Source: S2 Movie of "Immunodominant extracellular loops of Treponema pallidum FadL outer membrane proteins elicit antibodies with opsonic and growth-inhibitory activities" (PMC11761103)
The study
The authors grow the syphilis spirochete Treponema pallidum subsp. pallidum (TPA) in vitro with rabbit epithelial cells (Sf1Ep) in TpCM-2 medium under low oxygen. They add heat-inactivated sera or antisera and test whether antibodies affect spirochete number, motility and attachment to the cells without phagocytes or active complement.

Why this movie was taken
It belongs to a set of movies comparing spirochetes after different sera. Here the Nichols strain was incubated for seven days with 10% normal rabbit serum (NRS), heat-inactivated, a control for serum from immune rabbits. It is darkfield microscopy: no stain or fluorescent marker, and objects that scatter light appear bright on a dark background. Single panel, 168 frames. No clock, scale bar or labels are visible in the supplied frames; frame interval and magnification are not stated. Whether the sample is the culture supernatant or the trypsin-released fraction is not stated.

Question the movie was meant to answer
What do the spirochetes look like and how do they move after seven days with this serum, and is there other material in the field?

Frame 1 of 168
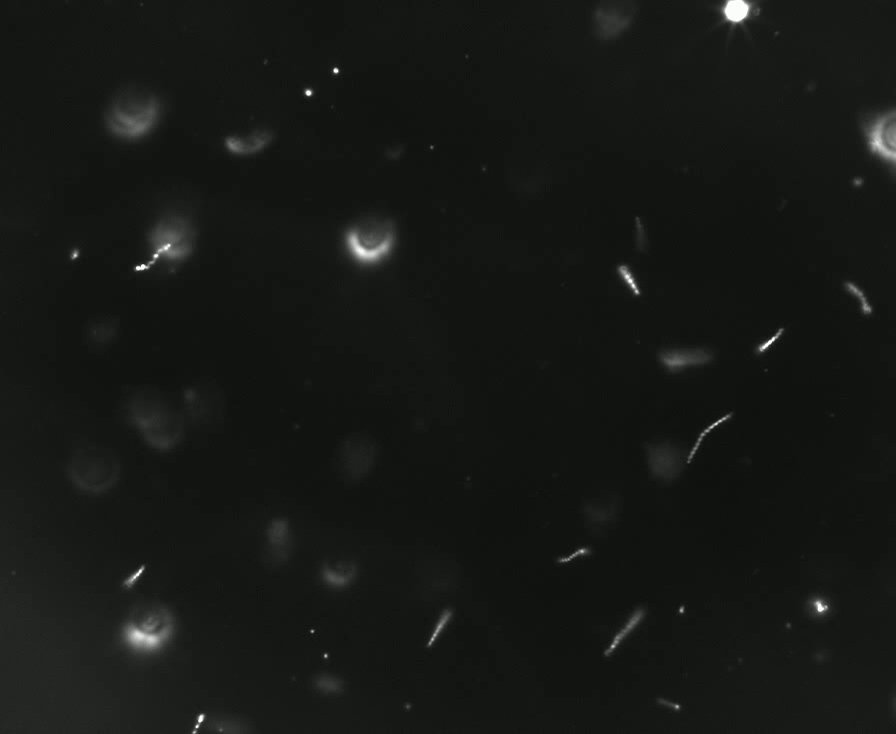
Treponema pallidum is a thin spirochete driven from inside: flagellar motors near each pole rotate filaments lying in the periplasm, between the outer membrane and the cell cylinder, and this sends waves along the body. The outer membrane is known to be fragile and poor in surface-exposed proteins, so antibodies reaching those few proteins might disturb attachment, nutrient uptake or membrane integrity even without phagocytes or complement. Normal rabbit serum should lack most of that specific antibody, so this culture gives the baseline after seven days.

The spirochetes have kept their spiral architecture: about a dozen lie in or near focus, and several show regularly spaced bright points where successive turns scatter light. They are mostly separate, with no large aggregates. One is longer than its neighbours and gently bent; it may be nearing division, although tilt also alters apparent length. Another, at the edge of a hazy body, has coarser, uneven bright knots, which could reflect distortion, adhering particles or tilt.

The crescents and hazy discs are probably defocused spirochetes or particles at other depths, and the compact points could be serum particles, medium precipitate or cell debris. An intact shape does not prove viability, and motility must be judged from later frames.

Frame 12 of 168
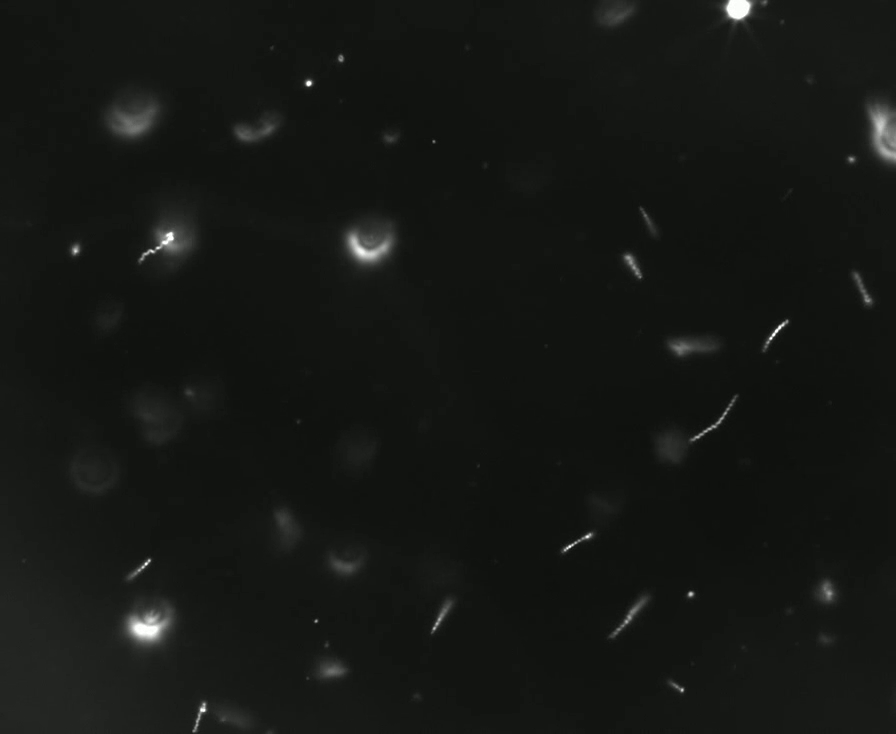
The spirochetes are actively bending and probably rotating, so flagellar motors are still working in at least some cells after seven days in normal serum. The long spirochete shows this best: its bend lies on one side at first, switches to the other within a few frames, returns, and switches again by frame 12. Either a bent body rolling about its long axis or a true bending wave would do this, and both require torque from the periplasmic filaments. A spirochete nearby goes from nearly straight to curved.

This is not yet evidence of swimming. Many spirochetes and small particles shift together in about the same direction, which indicates fluid flow, while several hazy bodies stay put, probably stuck to the glass.

The knotted spirochete remains beside its hazy body, but its outline hooks and thins over successive frames. Its coarse knots are therefore at least partly a matter of posture or orientation rather than fixed damage; whether it is attached there remains unclear.

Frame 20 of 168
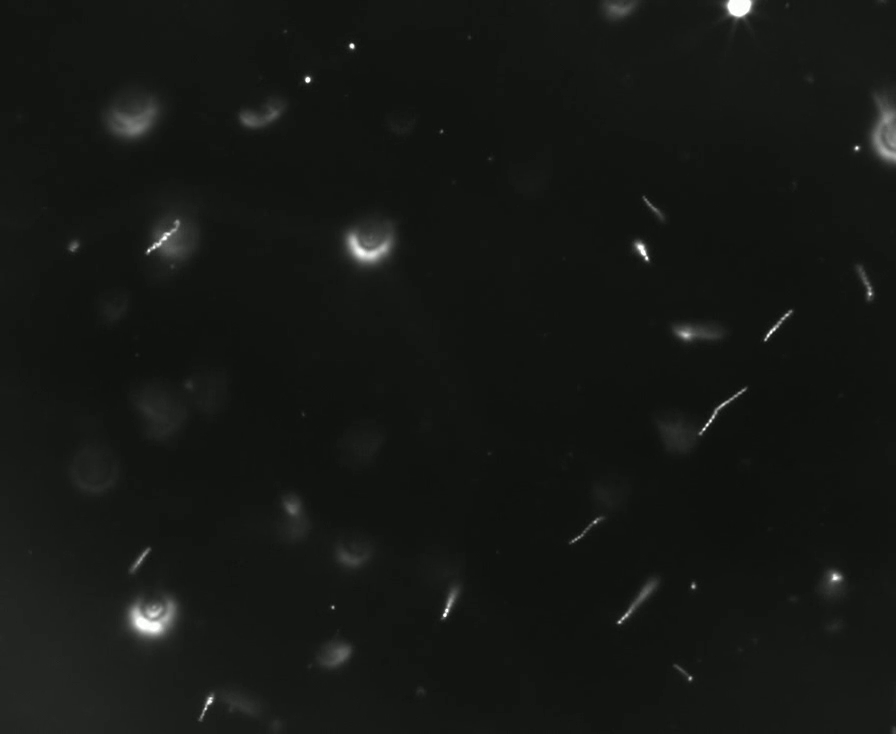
The long spirochete keeps flexing, and the motion is now clearly centred on its middle: it bows to one side, passes through nearly straight, and ends with a sharp bend to the other side. Its two arms stay fairly straight and are each roughly as long as a neighbouring cell in view, so this is probably a predivision cell hinging near its future division site, although no constriction is resolved.

The knotted spirochete straightens from its hooked posture and shows more even turns, further weakening the idea of fixed damage. It also shifts along with the drift while the hazy body beside it stays put, so firm attachment there looks unlikely.

Other spirochetes tilt or turn, one foreshortening into a compact bright shape. Their displacement still largely matches that of nearby particles, so flexing is evident but independent swimming is not. In other work, *T. pallidum* gains little net travel from flexing in thin fluid and translates better in viscous media.

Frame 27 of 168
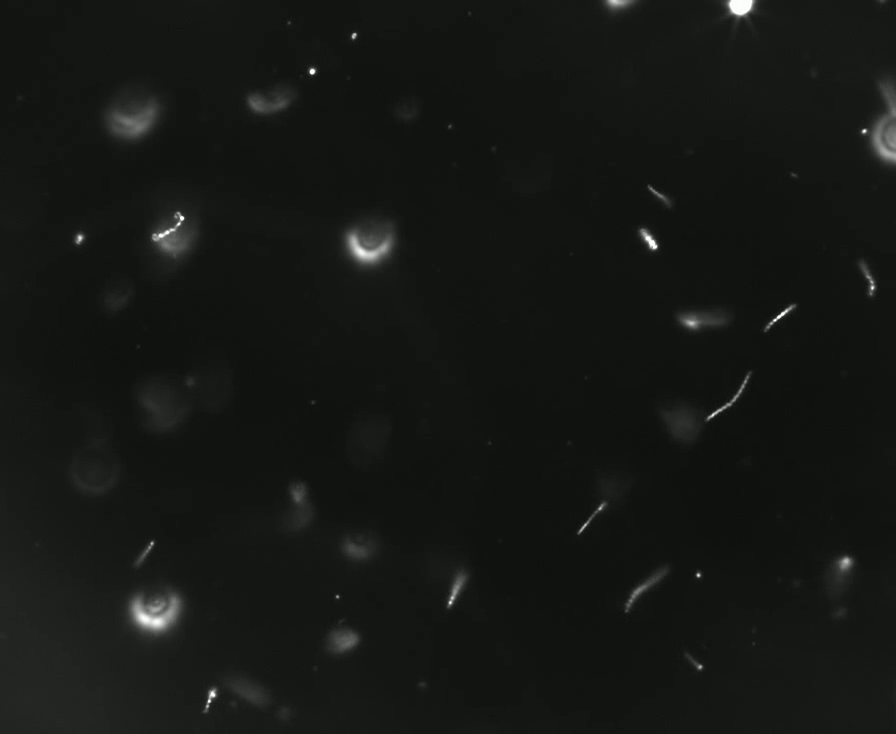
The motors keep bending the spirochetes, but the rhythm is irregular. The long cell flips its mid-body bend to the opposite side within about one frame, looks almost straight by frame 25, then bends again on that same side rather than alternating. A steady roll of a fixed bend would alternate sides, so the filaments at the two ends are probably changing their relative rotation, although bending out of the focal plane could also explain it.

The knotted spirochete goes from fairly straight back to hooked, now curled at both ends. Its hook is therefore a recurring, reversible posture, as expected when filaments near each pole deform a flexible cell cylinder. Another spirochete, near the lower edge of the group, goes from straight to gently S-shaped, so bending is not confined to the long cell.

Translation still broadly follows the drifting particles, leaving active flexing without clear swimming. The cells remain separate, with no visible clumping.

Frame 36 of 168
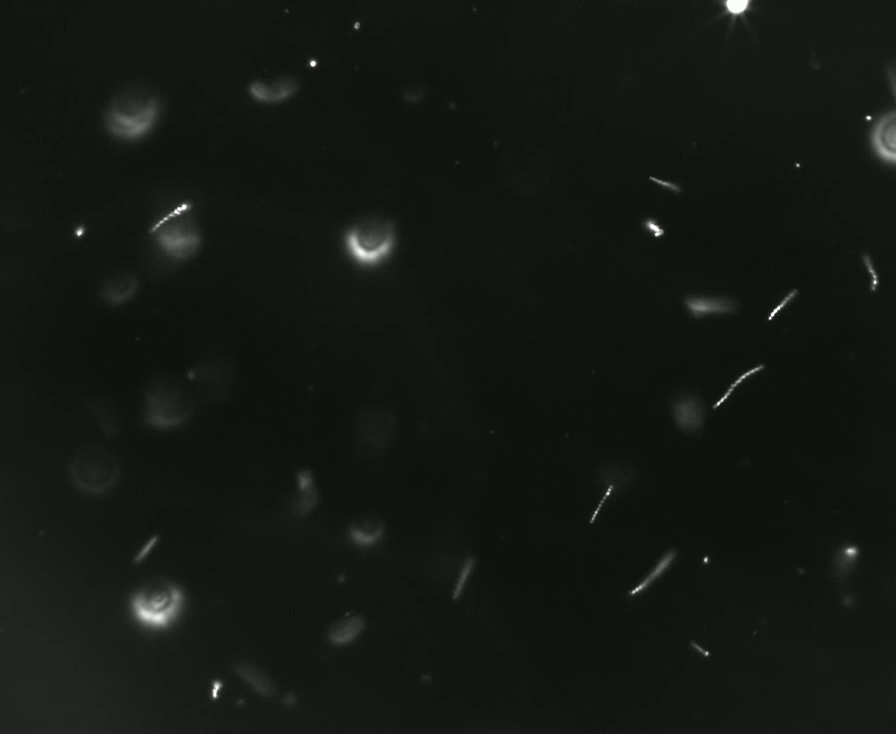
The long spirochete now swings its mid-body bend in a regular order, which fits sustained flagellar torque rolling a bent cell about its long axis. It bows to one side, flips by frame 29, straightens by 31, bows back at 33, straightens at 35 and flips again at 36: about one cycle every six or seven frames. This weakens my previous suggestion that the two ends change their relative rotation; a planar bending wave also remains possible. Evenly spaced turns continue through the middle, so any future division site is still not visibly constricted.

The knotted spirochete uncurls by frame 31, hooks one end again at 33, then becomes nearly straight. It has shifted with the drifting particles away from the hazy body, which stayed put, strengthening the case against attachment. A cell near the lower edge shortens into a compact bright form, most likely by tilting end-on rather than contracting. Flexing persists, but independent swimming is still not shown.

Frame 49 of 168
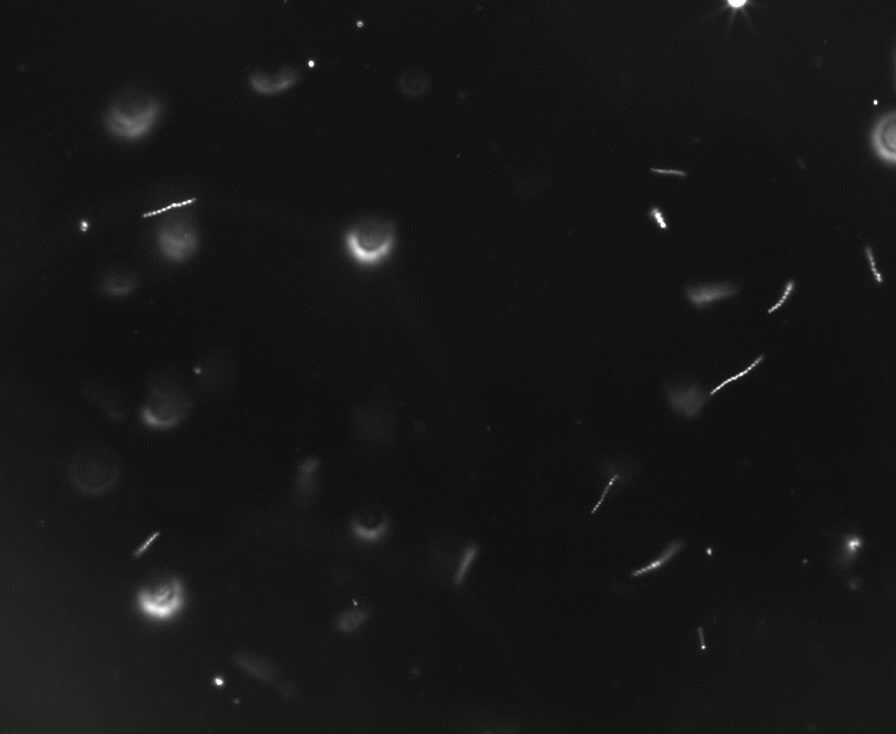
The knotted spirochete now shows that its flagellar motors can fold the cell body sharply and let it recover. It goes from nearly straight to almost a right angle by frame 38, is still bent at 40, then opens out by 43. By frame 49 it lies long and straight with evenly spaced bright turns, so the earlier coarse knots were mostly posture and tilt rather than structural damage. The recovery probably combines a change in flagellar torque with elastic recoil of the cell cylinder.

The long spirochete keeps alternating sides, at first with smaller bends: it bows one way at 37, weakly the other way at 39, back at 41 and over at 43. It then makes fuller bows at 45 and 47–48. The intervals are uneven, so rolling of a bent cell continues without a fixed cycle.

A blurred rod on the far side of the field sharpens to reveal regular turns, confirming that at least some hazy objects are spirochetes out of focus. The compact form near the lower edge shrinks to a point, consistent with tilting end-on. Cells still drift with particles, without clear independent swimming.

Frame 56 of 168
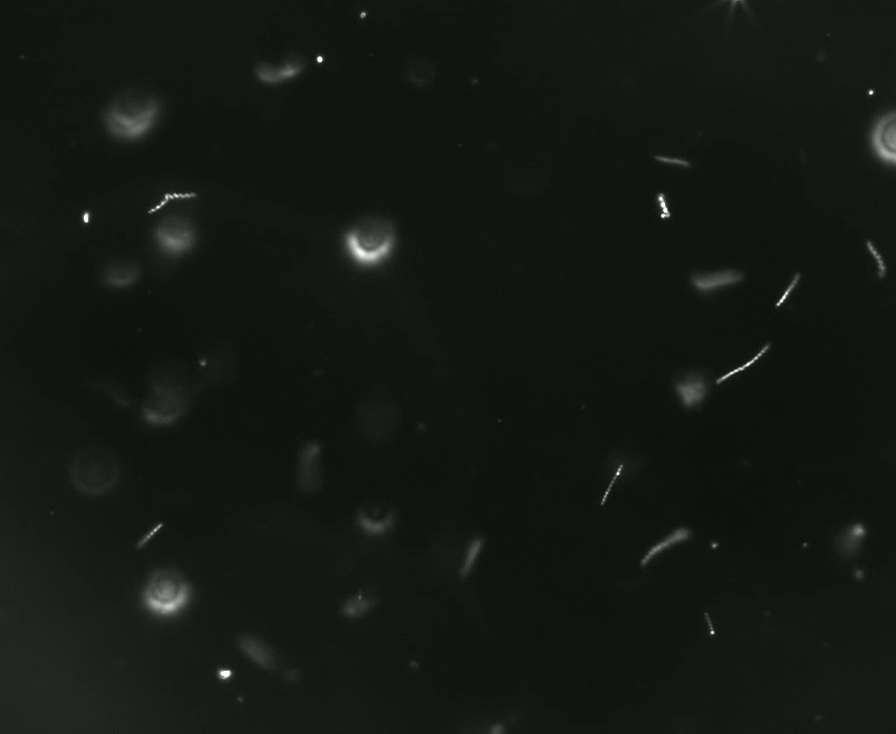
The formerly knotted spirochete folds again, which supports reversible bending rather than lasting damage. It stays nearly straight through frame 53, bends slightly at 54–55, then kinks near mid-body by 56 into two arms with visible helical turns. The abrupt onset fits a change in flagellar torque at one end, since filaments from the two poles are thought to overlap near the middle in *T. pallidum*; rolling of an already bent cell could contribute. When straight, this cell is about five-sixths as long as the long spirochete, so it too may be predivisional, though no constriction is visible.

The long spirochete straightens at frame 50, bows at 51, then returns to a shallow S by 56. The cell at the far side goes from straight to curved, and one near the lower edge bends, straightens and bends again. Flagellar activity is therefore shared among several cells after normal serum, while their displacement still matches particle drift.

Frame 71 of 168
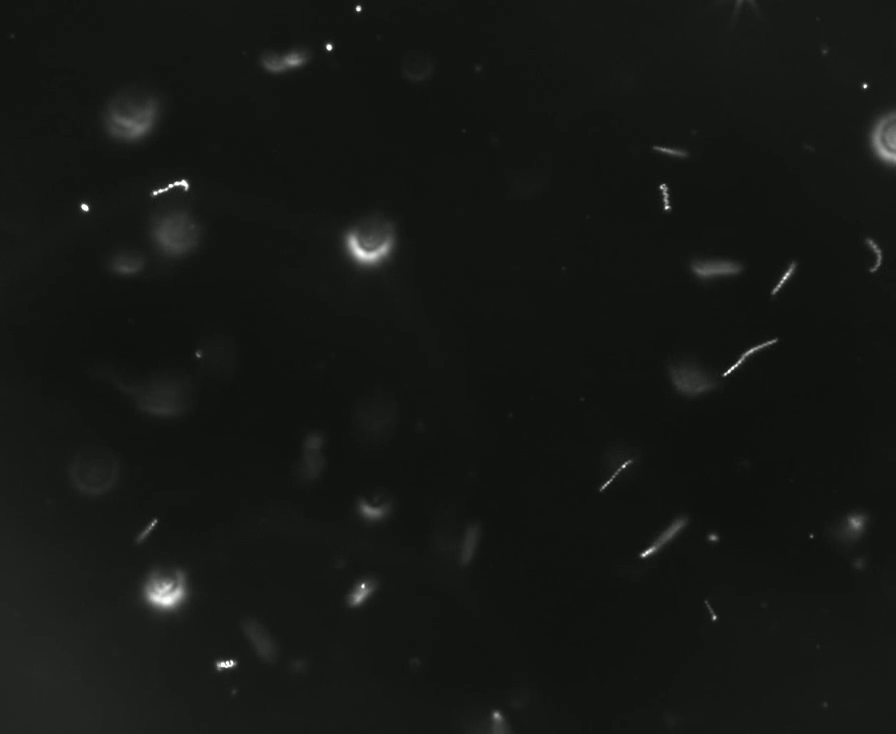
The spirochetes keep flexing, and in the formerly knotted cell the bend now changes place along the body, so more than rolling of one fixed mid-body kink is involved. This cell folds more sharply by frame 59; by 61–66 the bend lies near one end, both ends curve at 69, and by 71 the opposite end hooks. Shifting torque between the two polar sets of periplasmic filaments is a likely cause, though a three-dimensional bend seen from changing angles could contribute.

The long spirochete straightens at 59, then bows to one side at 61, the other at 66, back at 69 and over again at 71. A shorter neighbour curves and straightens, while the cell at the far side tightens into a C.

A compact bright object near the lower edge opens into a few tight turns, identifying it as a spirochete, probably tilted; compact shape alone does not mean debris. Net displacement still matches drifting particles, so swimming remains undemonstrated.

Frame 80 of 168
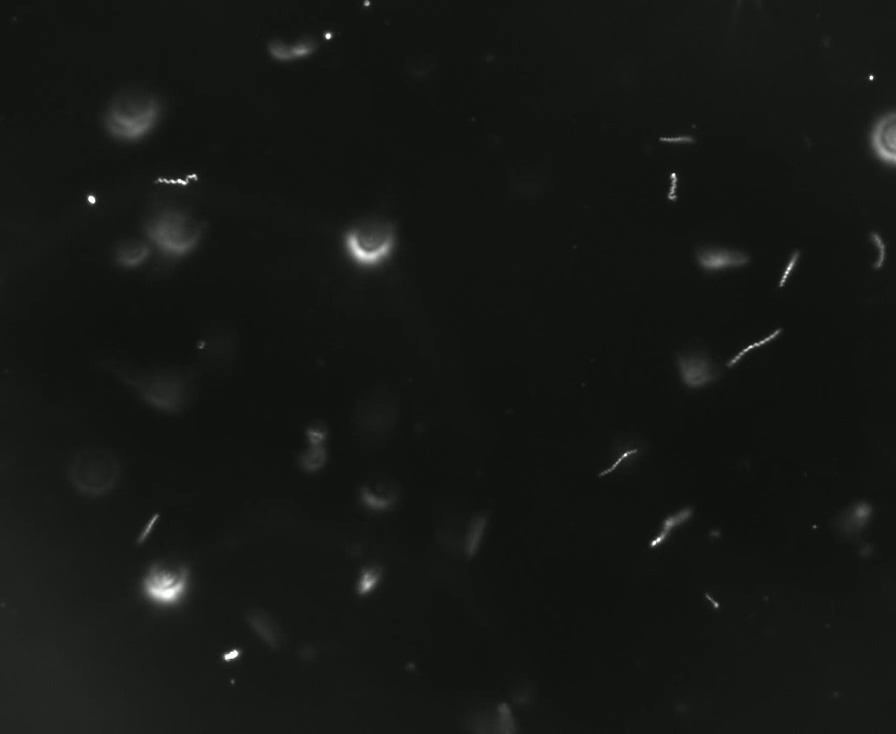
The spirochetes are still converting flagellar rotation into bending, and the formerly knotted cell again reshapes mainly near one pole. Its hooked end persists while the body arches around frames 74–77; the cell then flattens, and by 80 it shows even zigzag turns with that end kinked the opposite way. Torque from the filament bundle at that pole probably drives the reversal, although rolling of a hooked end would look similar. The helical turns survive it, so the cell cylinder seems elastic and intact.

The long spirochete is straight at 73, bows strongly at 75–76, is nearly straight by 78 and settles into a shallow S by 80. The lower neighbour kinks at 79–80 with one arm out of focus, so its bend is three-dimensional. Another neighbour, between it and the long cell, behaves differently: it eases into a shallow S over several frames while its bright turns, and a brighter spot near one pole, stay fixed along the body. That cell is probably not rotating, so drift alone does not produce the quick bends of its neighbours.

The tightly coiled form near the lower edge loses its separate turns and becomes a compact bright rod, supporting further tilting. Cells still travel with nearby particles, so drift explains most displacement.

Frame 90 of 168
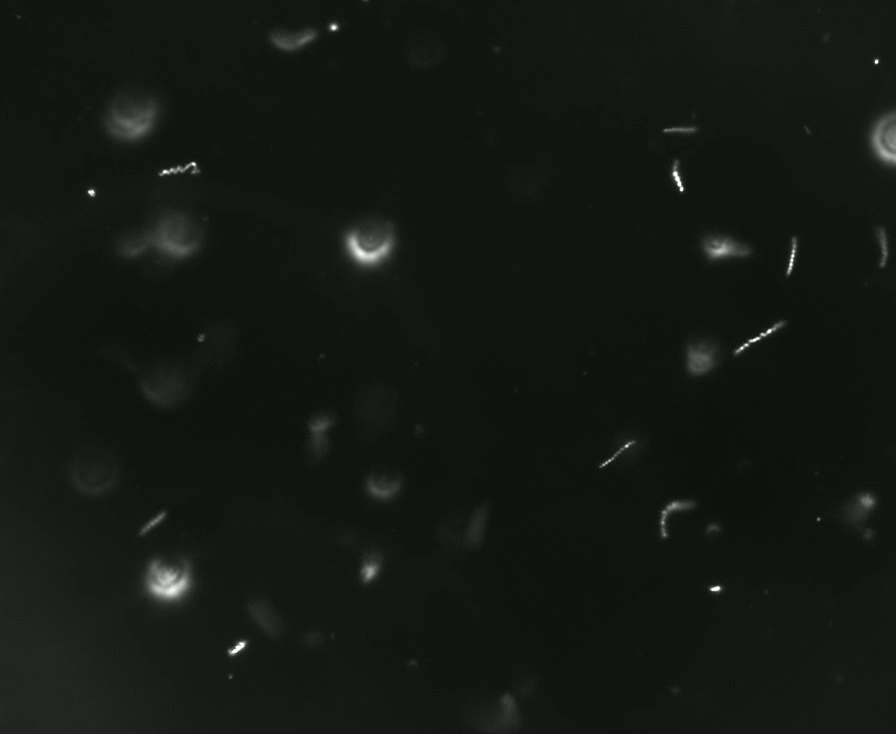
Flagellar rolling slows in the long spirochete while a neighbour folds sharply. The long cell loses its shallow S by about frame 85 and stays almost straight to 90. Its turns, which earlier changed pattern from one frame to the next, can now be followed from frame to frame, so it is probably rolling slowly; rotation by a nearly whole number of turns per frame could look similar. Its visible length also falls by about an eighth while its turns look coarser and further apart. Tilt alone would bring them closer together, so the body shape itself has probably changed, and part of it may bend in depth.

The kinked cell lower in the group curves at 83, relaxes by 87, then folds to nearly a right angle by 90 with helical turns visible, so this bend too is reversible. The formerly knotted cell arches into a V at 83, flattens by 87–88 and keeps one pole hooked. The cell at the far side relaxes from its C.

The compact form near the lower edge lengthens and regains texture, while a short cell elsewhere shrinks to a compact bright form, consistent with opposite tilts. Cells and particles still drift together, without clear swimming.

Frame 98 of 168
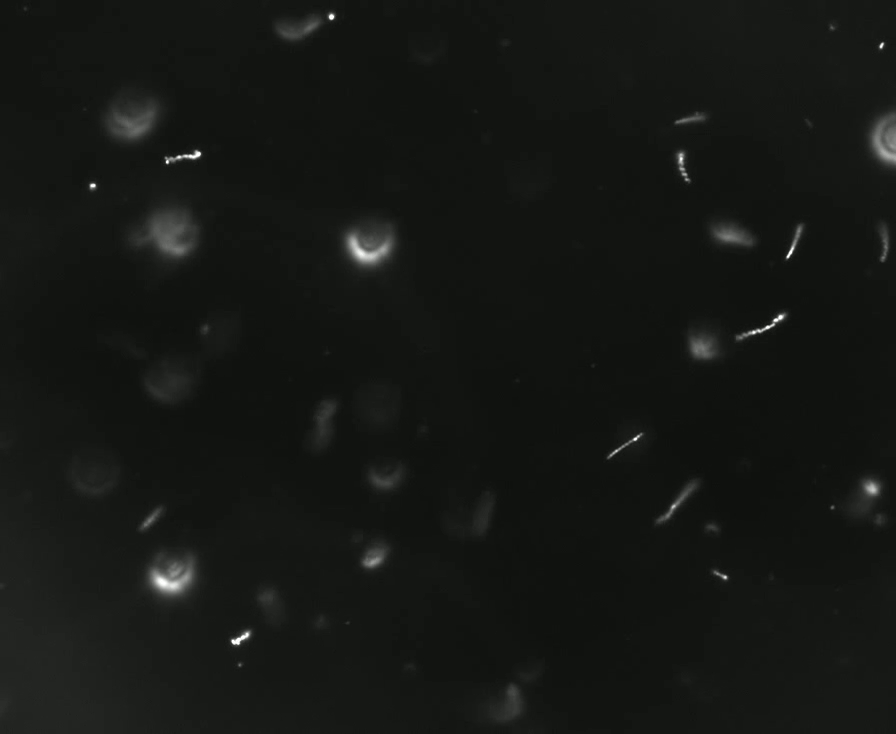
The long spirochete resumes visible bending, so its near-straightness was a pause in bending rather than a loss of motility. It stays straight through frame 93, bends abruptly at 94–95, then eases into a shallow curve by 97–98. The bend looks nearer the pole away from its hazy neighbour. However, the arm beside that neighbour is about as long as in the earlier mid-body bends, while the other is short, thick and bright, as if pointing along the line of sight. The hinge may therefore still be near mid-body. Its turns can mostly still be followed between frames, so any rolling remains slow.

The sharply folded neighbour opens within about a frame, then bends to the opposite side at 92, hooks at one end at 94 and is nearly straight by 97. A swing from one side to the other fits a bent cell rolling under flagellar torque, with elastic recoil as a possible contributor. The formerly knotted cell loses most of its polar hook, while another curves gently by 97–98.

The cell that had shrunk to a compact bright form opens into a short line, confirming tilt. Displacement still follows particle drift, without clear swimming.

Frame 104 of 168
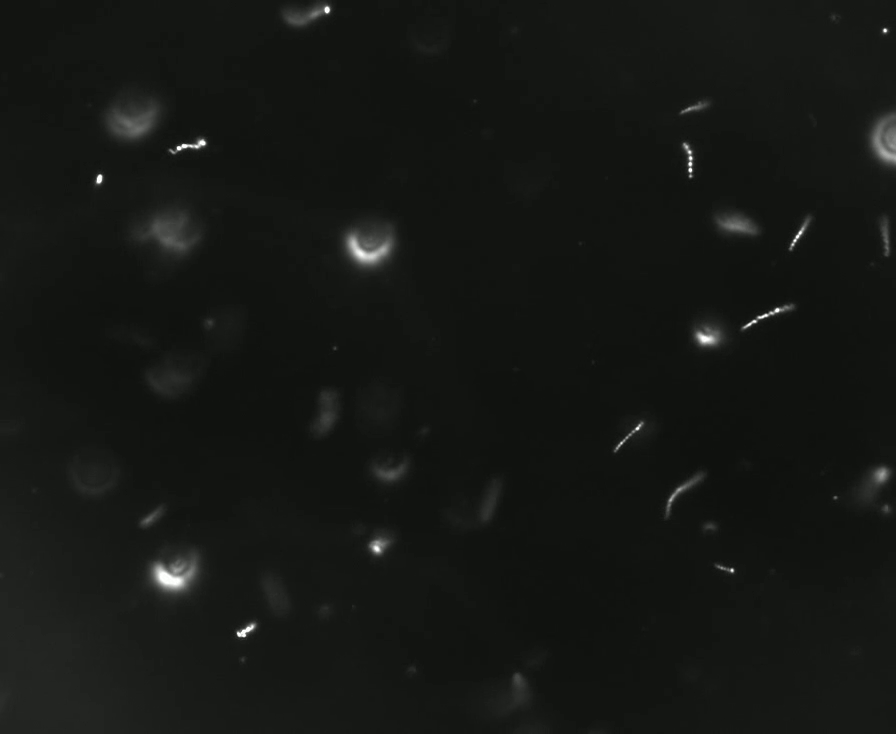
Bending in the long spirochete relaxes, then reverses, consistent with ongoing flagellar torque on an elastic cell. It is kinked at frames 99–100, straightens over 101–102 and bows gently the other way by 104. The arm away from its hazy neighbour again looks short and bright, so the kink may be near mid-body with that arm tilted in depth. Its turns become a regular row of bright points, so the kink left no visible distortion of the helix. Slow rolling of a bent body could give this reversal, with or without a change in torque.

The previously folded neighbour is straight at 100, then bends again from 101 and is clearly arched by 104, supporting repeated bending rather than one-way recovery. A shorter cell above the long one straightens near 101, curves to the opposite side by 102 and straightens again.

The hazy object beside the long cell brightens and compacts as it drifts, probably changing depth or tilt; its identity is unresolved. Spirochetes still travel with nearby material, so independent swimming remains unproven.

